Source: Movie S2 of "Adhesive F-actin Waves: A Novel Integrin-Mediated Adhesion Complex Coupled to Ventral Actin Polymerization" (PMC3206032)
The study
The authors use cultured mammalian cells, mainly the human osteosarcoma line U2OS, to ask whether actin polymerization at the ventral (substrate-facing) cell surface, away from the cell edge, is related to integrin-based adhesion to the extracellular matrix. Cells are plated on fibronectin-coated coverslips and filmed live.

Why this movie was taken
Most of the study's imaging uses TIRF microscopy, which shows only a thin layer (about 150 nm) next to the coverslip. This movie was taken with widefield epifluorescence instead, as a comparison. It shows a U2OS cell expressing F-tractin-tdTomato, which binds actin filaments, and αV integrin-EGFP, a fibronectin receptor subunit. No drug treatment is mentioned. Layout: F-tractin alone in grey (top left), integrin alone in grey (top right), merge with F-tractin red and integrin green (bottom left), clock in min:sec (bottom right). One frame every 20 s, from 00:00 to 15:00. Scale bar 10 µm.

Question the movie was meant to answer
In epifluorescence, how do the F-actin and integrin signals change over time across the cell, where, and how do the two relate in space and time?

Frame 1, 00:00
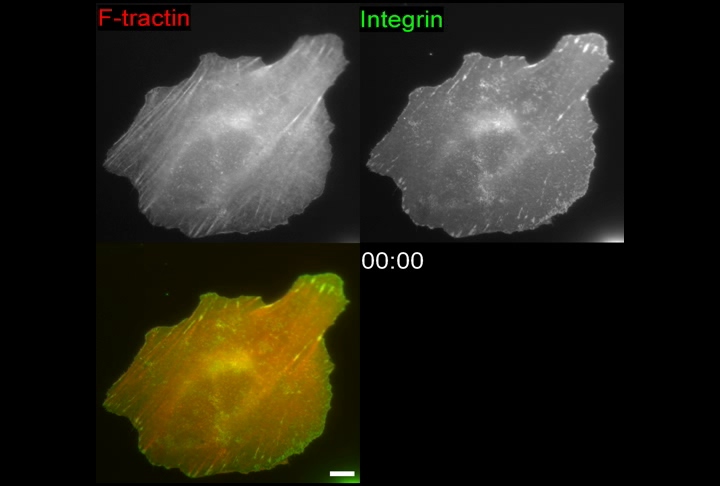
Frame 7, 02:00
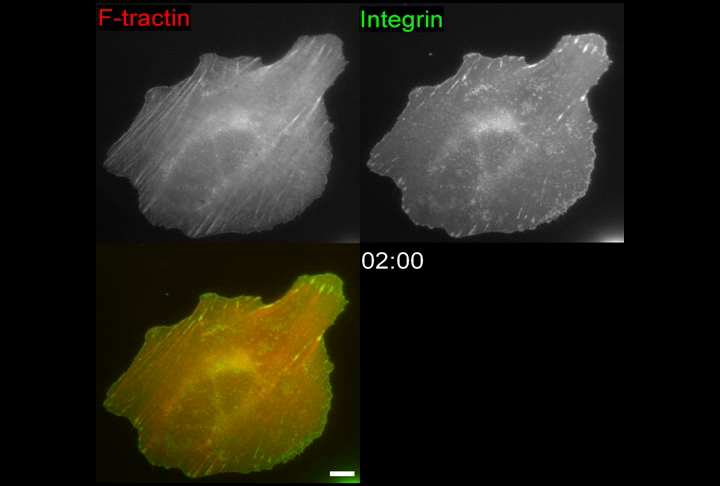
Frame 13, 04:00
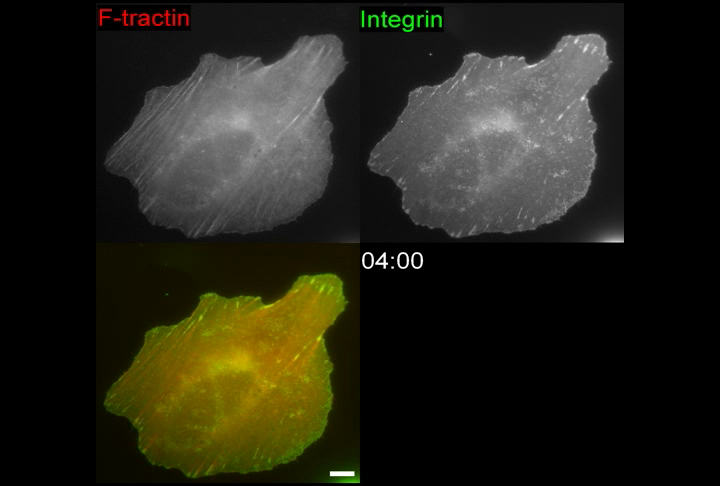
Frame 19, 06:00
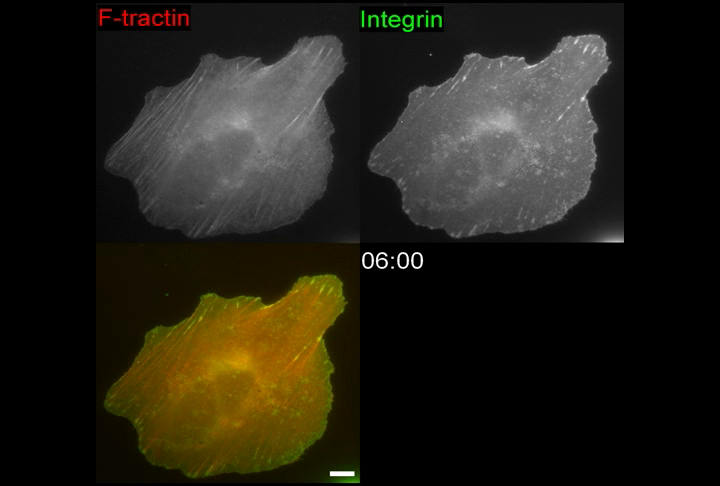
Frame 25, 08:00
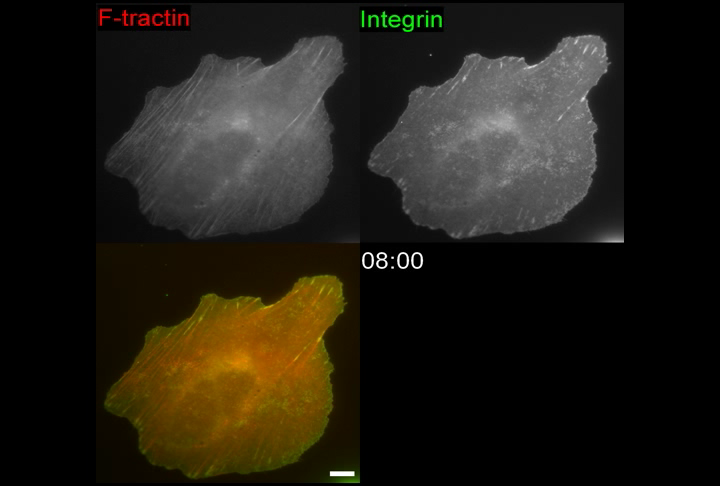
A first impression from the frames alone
ΑV integrin gathers after ventral actin and outlives it, reversing the usual adhesion-first order. Frames: actin is clear in the first band at 00:40-01:00, while integrin peaks at 02:40-03:20 and remains when the actin is gone at 04:00. The same order recurs beside the long bundle (actin 06:00-06:40, integrin peak near 07:20) and at the lower nuclear border. The notes give a best lag of 40-60 s across the ventral interior. Established: in focal adhesions, integrin engagement usually goes with or precedes actin linkage. Inference: actin may push the membrane onto the matrix or concentrate activators, so that integrin binds and is then released slowly. Order alone does not show cause.

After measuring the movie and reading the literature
Integrin follows actin waves under the cell
Under one spread human cell, brief patches of actin form first and an adhesion receptor (αV integrin) usually gathers in the same spots about 40 seconds to a minute later and stays longer, which is exactly the published main result of the source paper.

The observation is real in this one cell, and it is the source paper's own main result. Cause and mechanism cannot be tested in the movies: none opened has a membrane marker, a drug or an integrin block.

Short-lived actin patches appear under the cell away from its edge, and αV integrin brightens in the same places afterwards. Of 102 integrin events, 82 had a detectable actin peak: 73 followed actin, 6 coincided and 3 led, with a median lag of about 60 s. At random positions only about half would follow. Correlated over the interior, the lag is about 42 s (bootstrap CI 36-46 s). It holds in each half of the movie, reverses when time is reversed and disappears when one channel is displaced sideways. At the rim, in the same frames, there is no delay, so camera timing cannot explain it. The exact lag depends on filtering, and 29 of 92 blocks peak at zero. At the first band actin peaks at 01:20 and integrin at 02:40, and integrin falls five frames later; all three named sites keep the order, the lower nuclear border least cleanly.

The order repeats in two of three other movies: weakly in TIRF with the tags swapped (80 s; 14 of 16 qualifying blocks positive), and clearly for Arp3 before integrin (75 s; 21 of 21). In both, the rim also lags, so the zero-lag rim is not general. The third cannot test order.

The paper reports all of this. Fig. S1 shows this very cell. Fig. 1 gives a rise lag of 83 s and a fall lag of 135 s, Fig. 2 extends it to two other cell types, and Fig. 6 with Table S1 places actin and Arp3 first and integrin last. The Discussion states that the order differs dramatically from focal adhesions, so the reversal is the authors' claim.

On mechanism the reader is half right. In the paper, integrin waves need actin polymerization, and αVβ3 block inhibits integrin waves while actin waves persist. But actin pressing the membrane onto the matrix fits poorly: actin rises 48 s before close contact, integrin within about 14 s of it. The authors favour talin-driven activation, in a model they call speculative. Removing fibronectin, adding manganese or blocking both integrin classes also suppresses actin waves, which suggests feedback.

The nearest paper is the source itself. What I add is a lag number for its epifluorescence cell; nothing biological is new.

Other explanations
1. Channel timing, bleaching or misregistration, <2%. For: strong tdTomato bleaching, two channels. Against: zero-lag rim in the same frames, sign flips on time reversal, spatial-shift null; paper reports no effect of acquisition order.
2. Fluorophore kinetics, <2%. For: different tags. Against: S1 with tags swapped keeps the order, though weakly, and Fig. 1E.
3. Membrane approaching the glass or focus without integrin recruitment, about 5%. For: no membrane marker, and IRM darkening coincides with integrin. Against: visible in widefield; αVβ3 block inhibits integrin waves only.
4. Actin pushes the membrane onto the matrix (the reader's first mechanism), about 15%. For: actin comes first; the paper allows force-induced integrin change. Against: F-tractin rises 48±30 s before IRM contact, integrin within about 14 s of it, so contact goes with integrin.
5. Endocytic or recycling patches, <5%. For: punctate integrin, and 20 of 102 integrin events without detectable actin. Against: Dynasore does not reduce wave frequency.

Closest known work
PMC3206032 (source, opened): same cell, probes, order, persistence and reversed-order argument. Differs only in that its lags are half-maximum lags from TIRF, mine are correlation lags from epifluorescence. Nothing biological is left as new.
PMC12380181 (review, opened at the adhesion passages): cites Case and Waterman 2011 for ventral waves directing sequential assembly and disassembly of focal adhesion components; no new timing in the passages read.
PMC5651867 (opened at selected passages): actin, Arp2/3, vinculin and integrin β gather at the leading edge before myosin X; different structure, no actin-to-integrin lag in those passages.
PMC4370635 (not opened, search opening only): ventral F-actin rosettes expanding as waves in breast cancer cells; no integrin lag in the opening.

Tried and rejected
Results against or weakening the reading:
- 9 of 82 paired integrin events did not lag (6 simultaneous, 3 leading) and 20 of 102 had no detectable actin peak.
- 29 of 92 interior blocks peak at zero lag, mostly weakly correlated ones.
- Frame-difference correlation is largest at zero lag in the interior (0.138), with a positive shoulder at +1 to +4; an 11-frame detrend gives +1 frame. The lag value depends on filtering.
- S1 is weak (r = 0.19), has 2 negative blocks of 16, and its rim lags by +2 frames; the S3 rim also lags (+7 frames). A zero-lag rim is therefore specific to S2 here.
- Undetrended S1 and S3 correlations peaked at long lags (+10, at the window edge, and +19 frames), dominated by slow trends, so detrended values are used.
- Lower nuclear border falls only 2 frames apart.
- First-band actin peak is 01:20, slightly later than the reader's 00:40-01:00.
S4 unused for order; no membrane marker in any movie.

